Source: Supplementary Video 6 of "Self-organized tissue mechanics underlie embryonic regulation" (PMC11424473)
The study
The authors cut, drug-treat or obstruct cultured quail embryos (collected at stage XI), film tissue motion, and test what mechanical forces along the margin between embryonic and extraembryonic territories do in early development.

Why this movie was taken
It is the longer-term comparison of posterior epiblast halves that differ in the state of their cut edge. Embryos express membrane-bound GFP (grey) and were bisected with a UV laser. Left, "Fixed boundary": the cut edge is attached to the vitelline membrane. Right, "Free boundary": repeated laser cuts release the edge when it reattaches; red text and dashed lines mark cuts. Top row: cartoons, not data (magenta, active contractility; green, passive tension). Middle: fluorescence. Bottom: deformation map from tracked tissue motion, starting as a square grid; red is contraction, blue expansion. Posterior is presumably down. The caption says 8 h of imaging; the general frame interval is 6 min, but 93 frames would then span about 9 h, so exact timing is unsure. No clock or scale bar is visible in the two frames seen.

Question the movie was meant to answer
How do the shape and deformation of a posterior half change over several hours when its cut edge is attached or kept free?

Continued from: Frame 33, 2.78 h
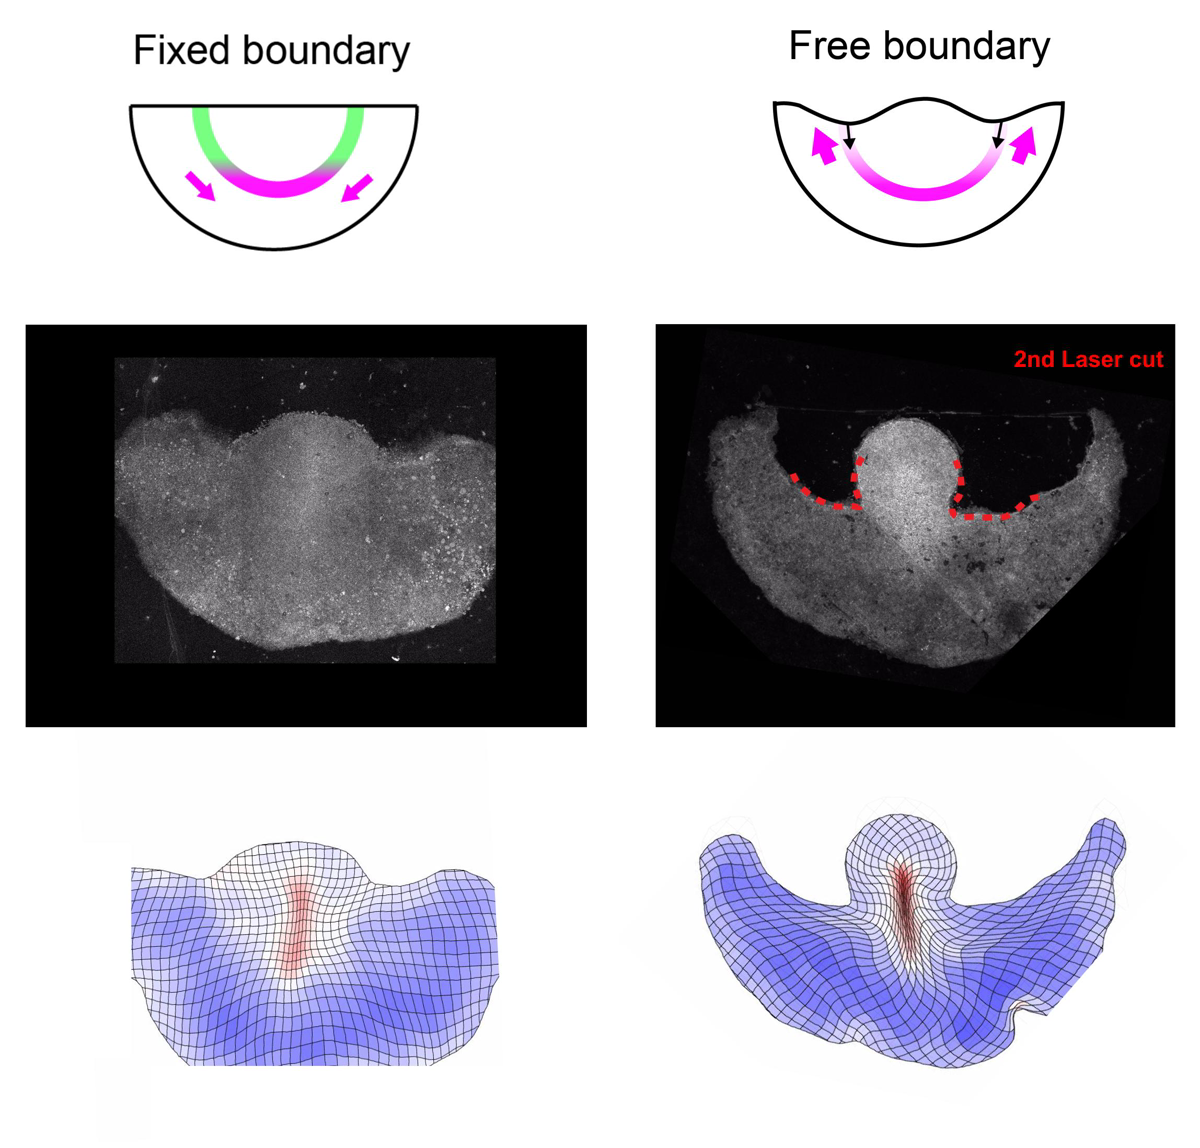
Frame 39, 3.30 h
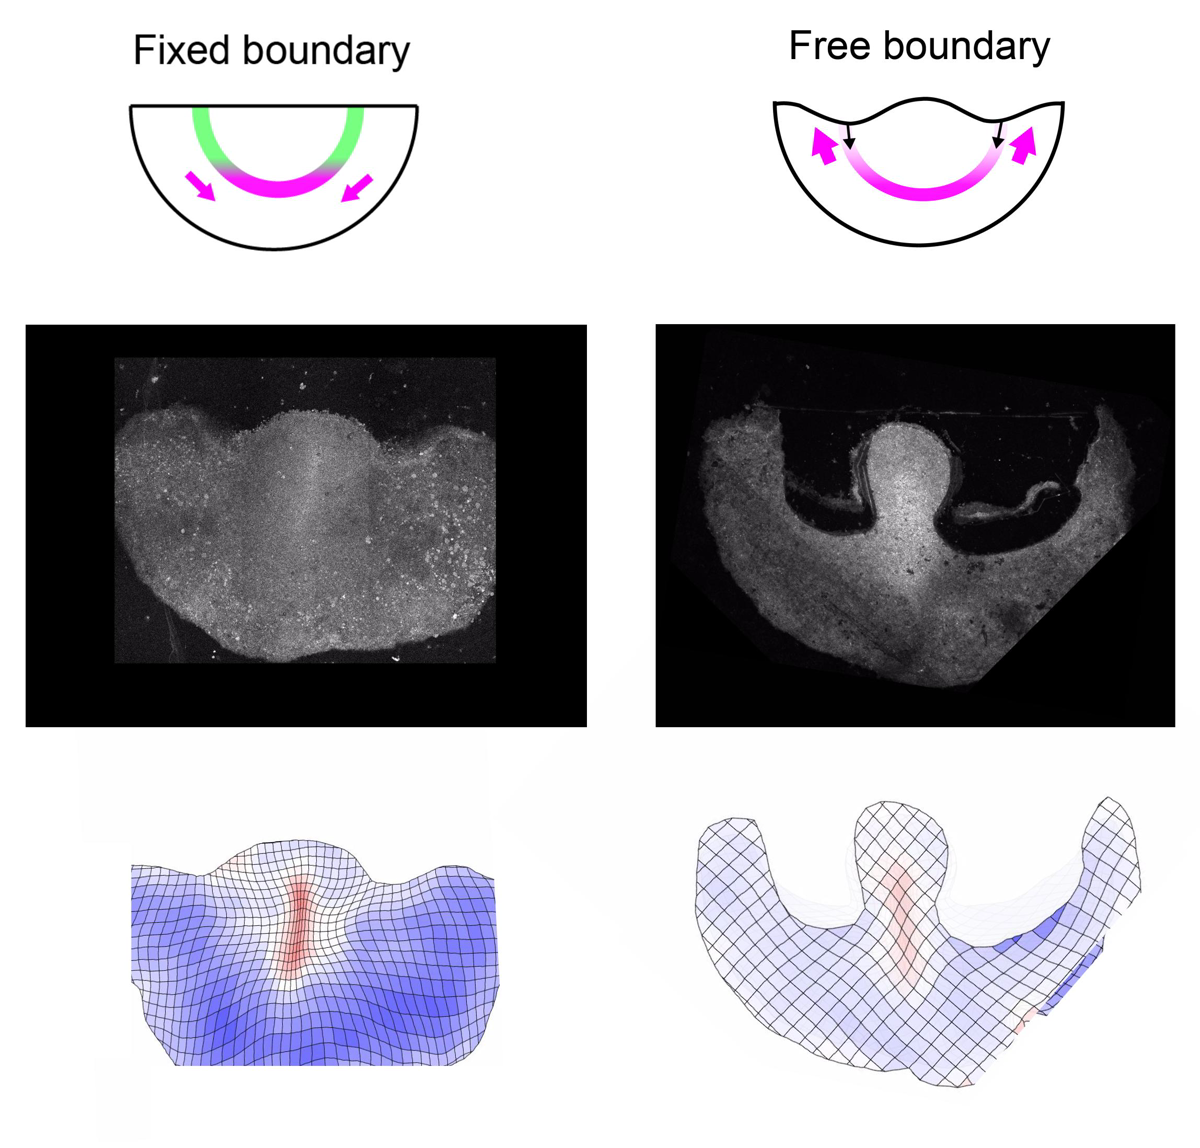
In the free half, the second cut restores the mobility that reattachment had restrained. The edge springs back within about one frame interval, leaving narrow strips of tissue stuck to the vitelline membrane. The indentations then keep moving posteriorly more slowly, while the stalk behind the dome narrows and lengthens. The stranded strips support adhesion as a main cause of the earlier stall. The quick opening probably releases stored tension, whereas the slower drift suggests continued margin contraction, with viscous flow still possible. Losing the strips also accounts for some of the thinning.

The free half's deformation map restarts on a fresh grid, so its paler shading does not mean that contraction reversed. Midline area loss is already appearing in it, but the strong expansion patches beside the cut edge and field limit may be tracking errors.

The attached half stays broad: its midline contraction deepens slightly while its extraembryonic tissue spreads and its posterior edge advances. Here, streak-like contraction proceeds without much convergence of the cut edge.

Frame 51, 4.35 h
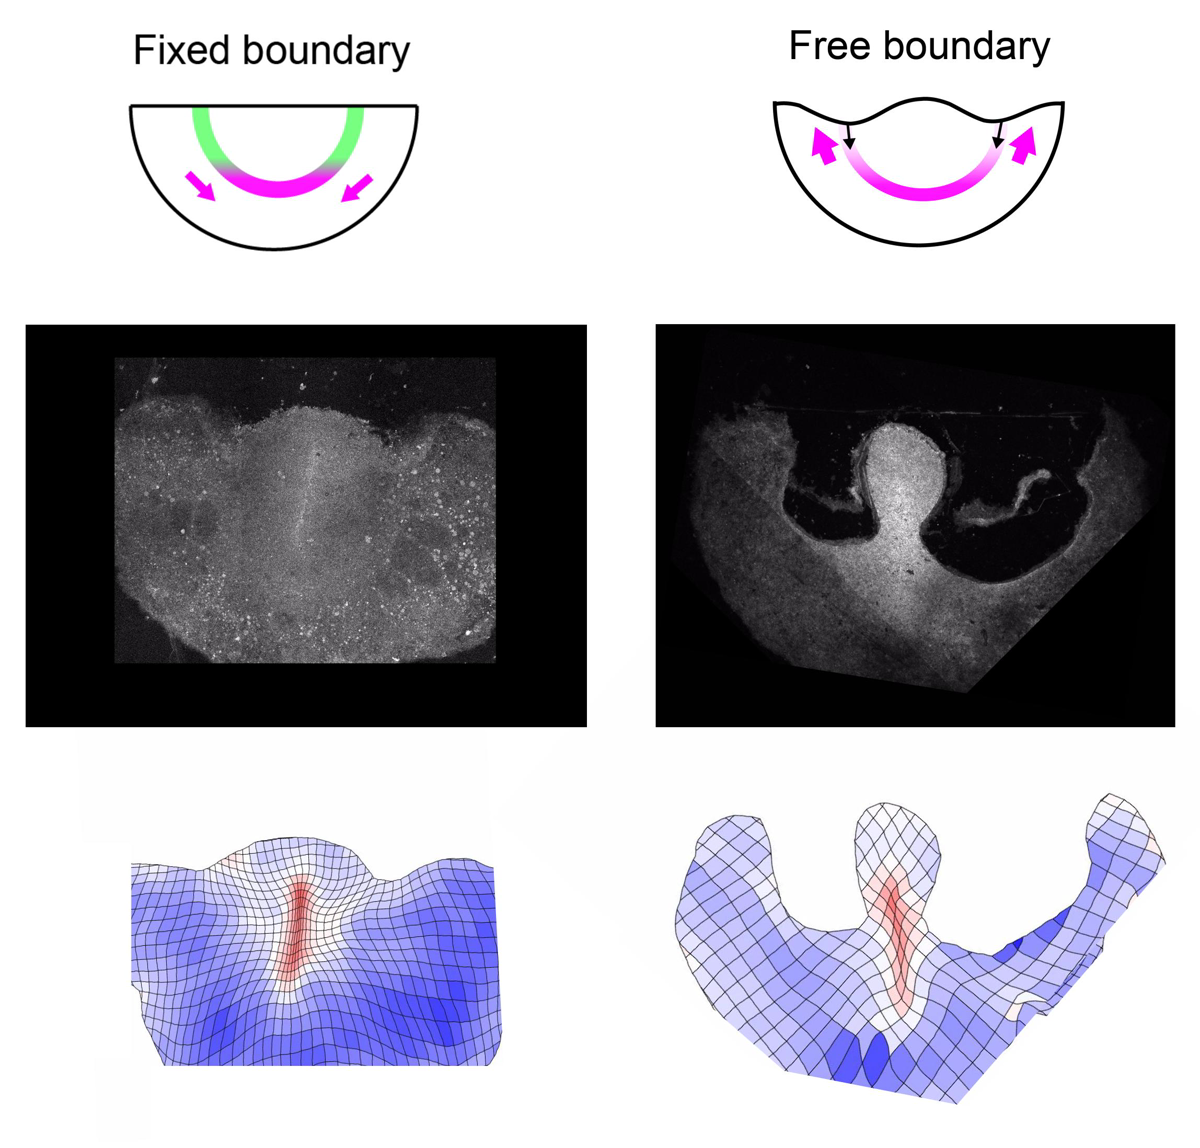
The free half keeps converging on its midline after release, but its cut edge gradually slows again. Most of the narrowing of the stalk and the deepening of the indentations comes early in the interval, then tails off. One indentation retreats more than twice as far as the other, perhaps because residual adhesion or margin tension differs between sides. The map barely follows that retreat, so it underestimates edge movement there. Slowing again fits renewed adhesion, discharged tension or a stiffening stalk.

Midline area loss nevertheless deepens and lengthens posteriorly. Since its map restarted, this half has built shading approaching that accumulated by the attached half since the start, suggesting faster contraction if the colour scales match. The intense expansion behind it, at the field limit, may be partly tracking error.

In the attached half, the broad membrane-GFP band sharpens into a thin midline line over the contracting zone. Cells there are probably crowding or folding into an early streak or groove, although focus may contribute. Its bulge stays broad, but a small gap opens beside one notch by about 4 h, probably where tension pulls on the anchored edge, and the extraembryonic shoulders creep anteriorly. Faint rounded darker patches are now visible in both flanks while the surrounding tissue keeps expanding.

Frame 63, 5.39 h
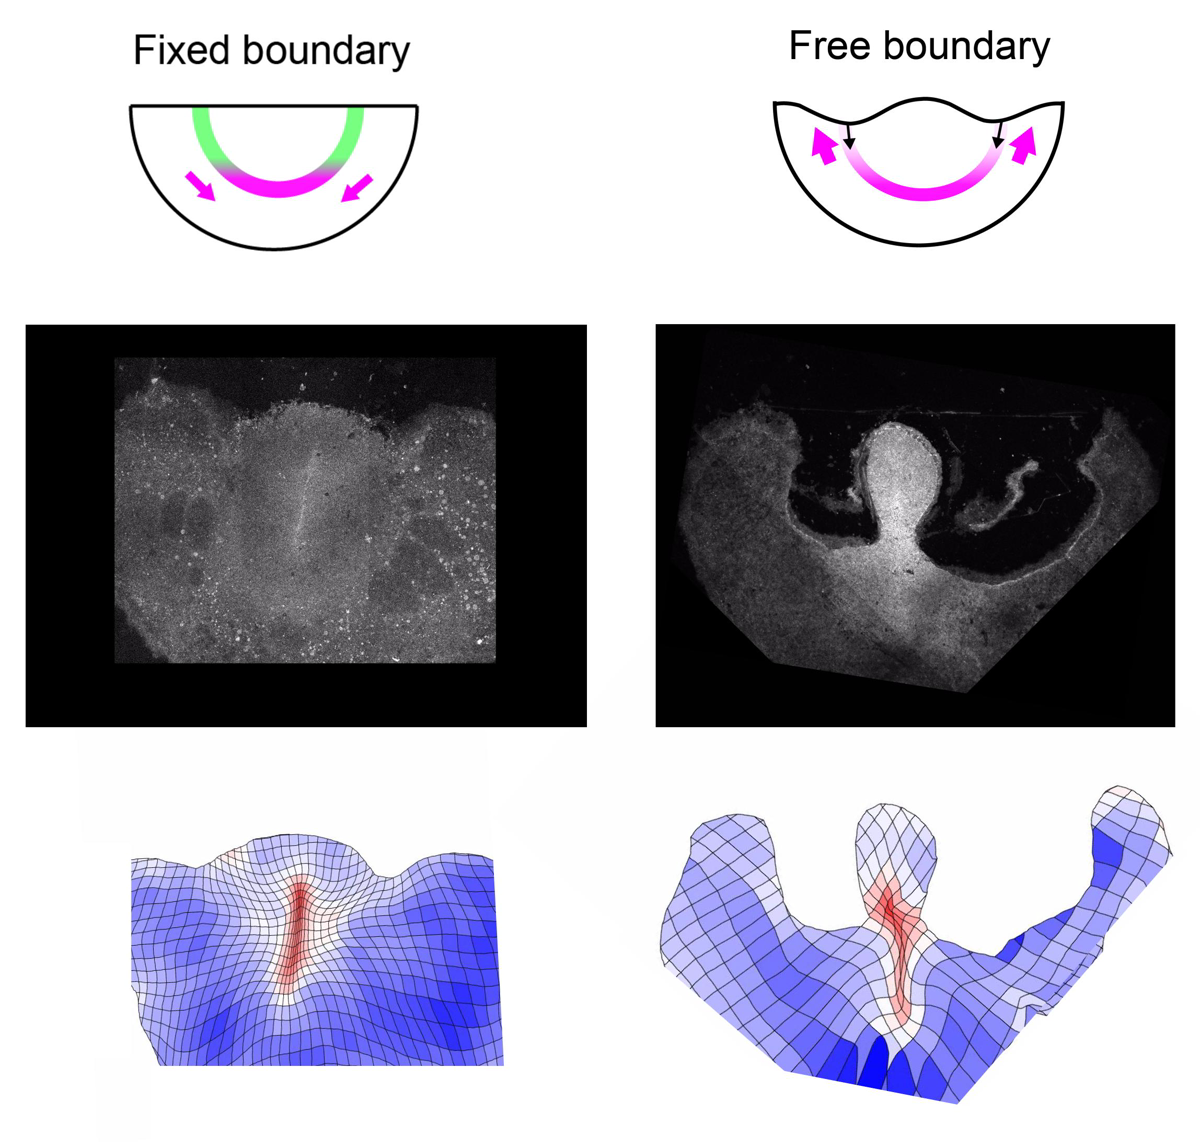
The free half has stalled again at its cut edge, while its midline keeps contracting. The indentations and stalk barely shift, and a dim fringe now lies ahead of the bright cut-edge line in both indentations. Edge cells are probably crawling back onto the vitelline membrane, which supports renewed adhesion as one cause of the slowdown; a stiffening stalk may also contribute. The strip stranded in the gap widens a similar dim sheet beside its bright cord, so this tissue can spread on the membrane even when cut off from the half. Area loss deepens at the dome's base, where flanking squares are drawn in, and the dome elongates slightly. Contraction thus no longer translates into much edge movement, while the flanks keep expanding.

The attached half deepens its streak-like contraction slowly, and the membrane-GFP line stands out more from its surroundings, making a brief focal effect less likely. Its bulge stays broad while the cut edge creeps anteriorly, opposite to the free half's earlier retraction, so an anchored edge can apparently crawl as well as hold. The gap at one notch persists. Extraembryonic tissue keeps spreading beyond the imaged field, and dark patches enlarge in both flanks, possibly where tissue is thinning or losing yolky cells beneath.

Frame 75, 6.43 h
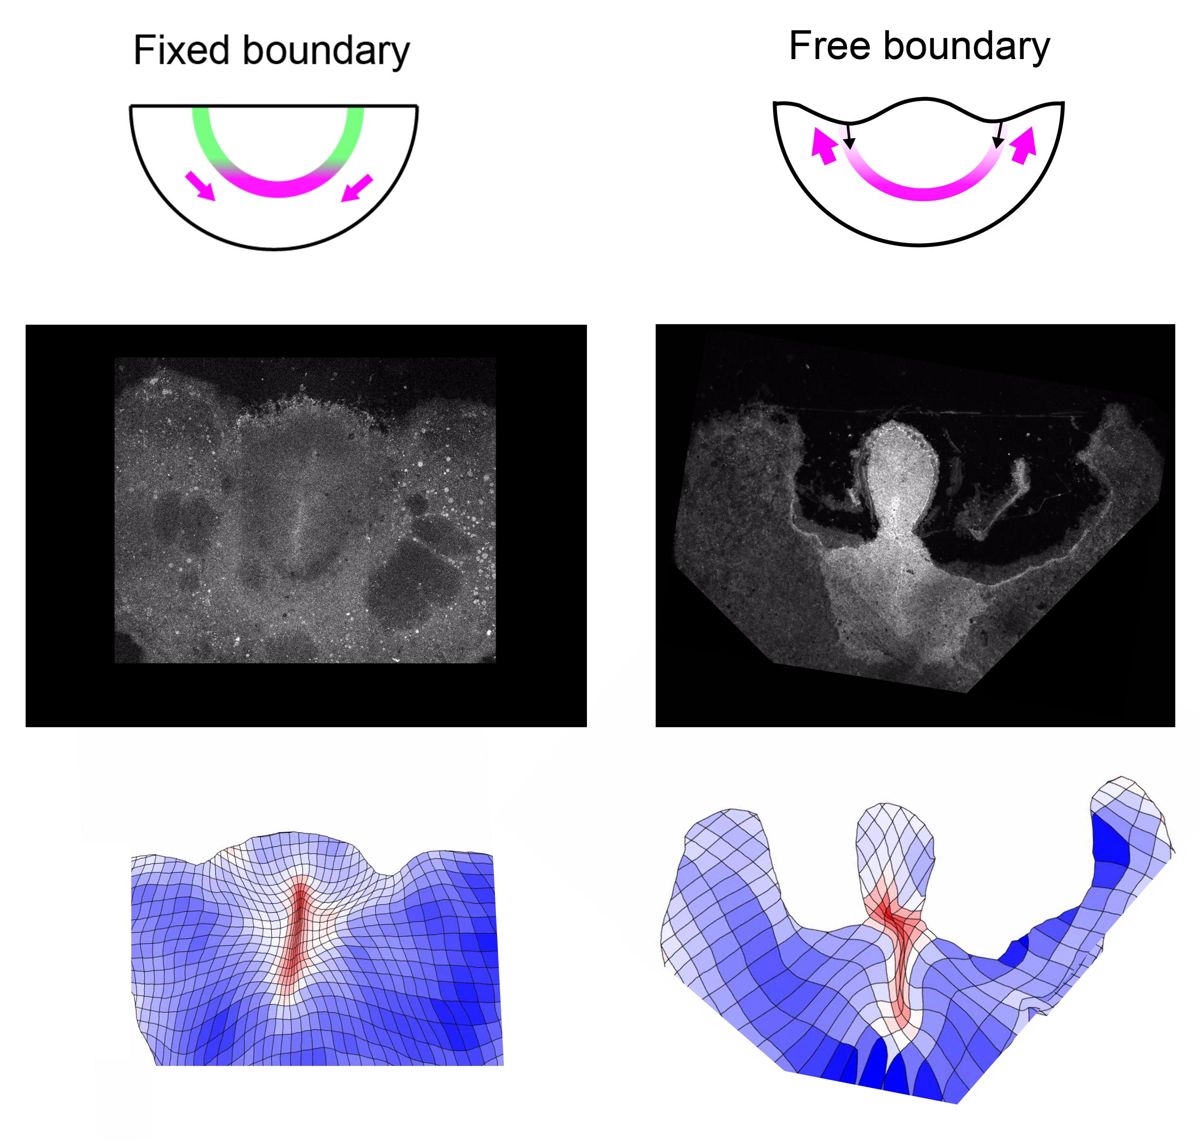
The free half is re-anchoring at its cut edge while its midline keeps losing area for most of the interval. The dim fringe in both indentations gradually broadens into the gap, whereas the bright line behind it and the stalk barely move. This strengthens the case that edge cells are spreading back onto the vitelline membrane, and the new footholds probably resist margin pull. Contraction deepens at the dome's base and along the slit until about 6.2 h, crumpling the grid there, so axial contraction continues without much retraction of the edge. The brighter embryonic tissue also becomes sharply separated from the dim flanks, possibly as the territories thin or thicken differently, although focus or tile shading may contribute. Its border meets the bright cut-edge line near the floor of each indentation, which supports reading the indentations as retracted margin ends.

The attached half contracts only slightly further, and its bulge stays broad while its rim loosens into bright, ragged cells that edge anteriorly. Its midline membrane-GFP line keeps its contrast as the surrounding embryonic territory darkens. Flank patches darken and gain clearer outlines, and neighbouring ones in one flank fuse, consistent with local thinning or detachment of underlying cells. The grid shows no matching local jump there, so rapid stretching alone is unlikely.

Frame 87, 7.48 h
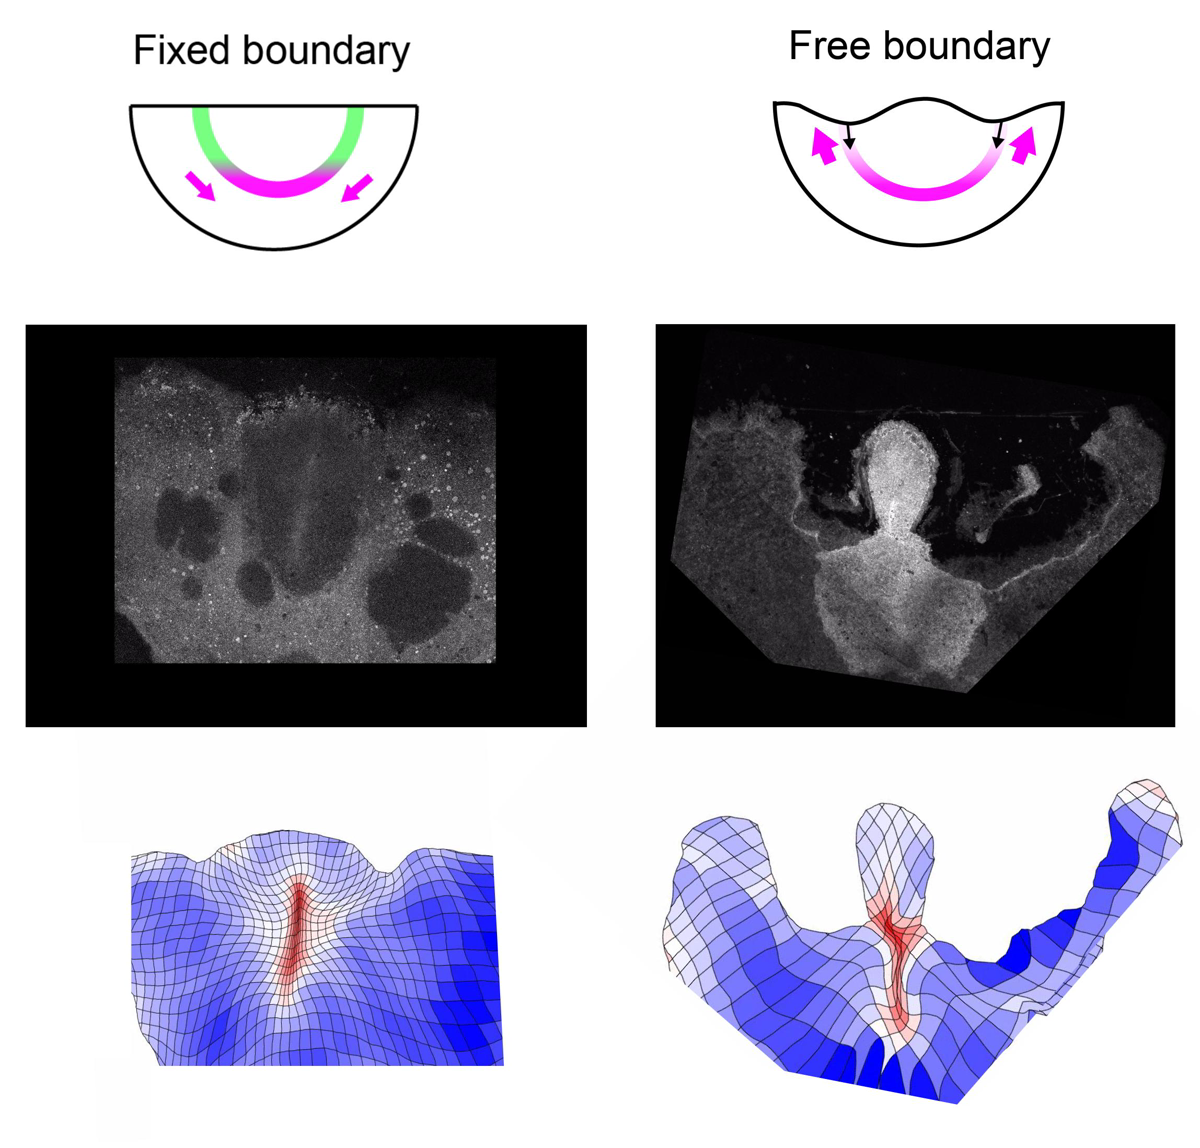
Both halves are now changing shape only slowly, with most of their convergence behind them. In the free half, the dome and stalk hold their size and the midline slit no longer deepens, while the dim fringe becomes about half as wide again in one indentation, with loose cells and ragged protrusions ahead of it. That fits a re-anchored edge resisting margin pull, although weaker contraction is also possible. The flank beside this indentation keeps expanding and its horn shifts outward, so extraembryonic spreading continues, but the map follows this edge poorly.

In the attached half, the midline contracts little further, yet its embryonic territory darkens into a clear, elongated oval. Its membrane-GFP line dims only in step with that oval, keeping its width and its contrast, so the streak-like axis shows no sign of regressing. The rounded flank patches darken to a level near the oval's; the largest enlarge modestly, while smaller ones appear and a patch beside the oval's posterior end more than doubles in area. Because the grid shows no matching local stretch, these are probably areas where yolky deep cells have thinned or separated beneath the epithelium, perhaps with fluid collecting there. The cut edge still creeps anteriorly.

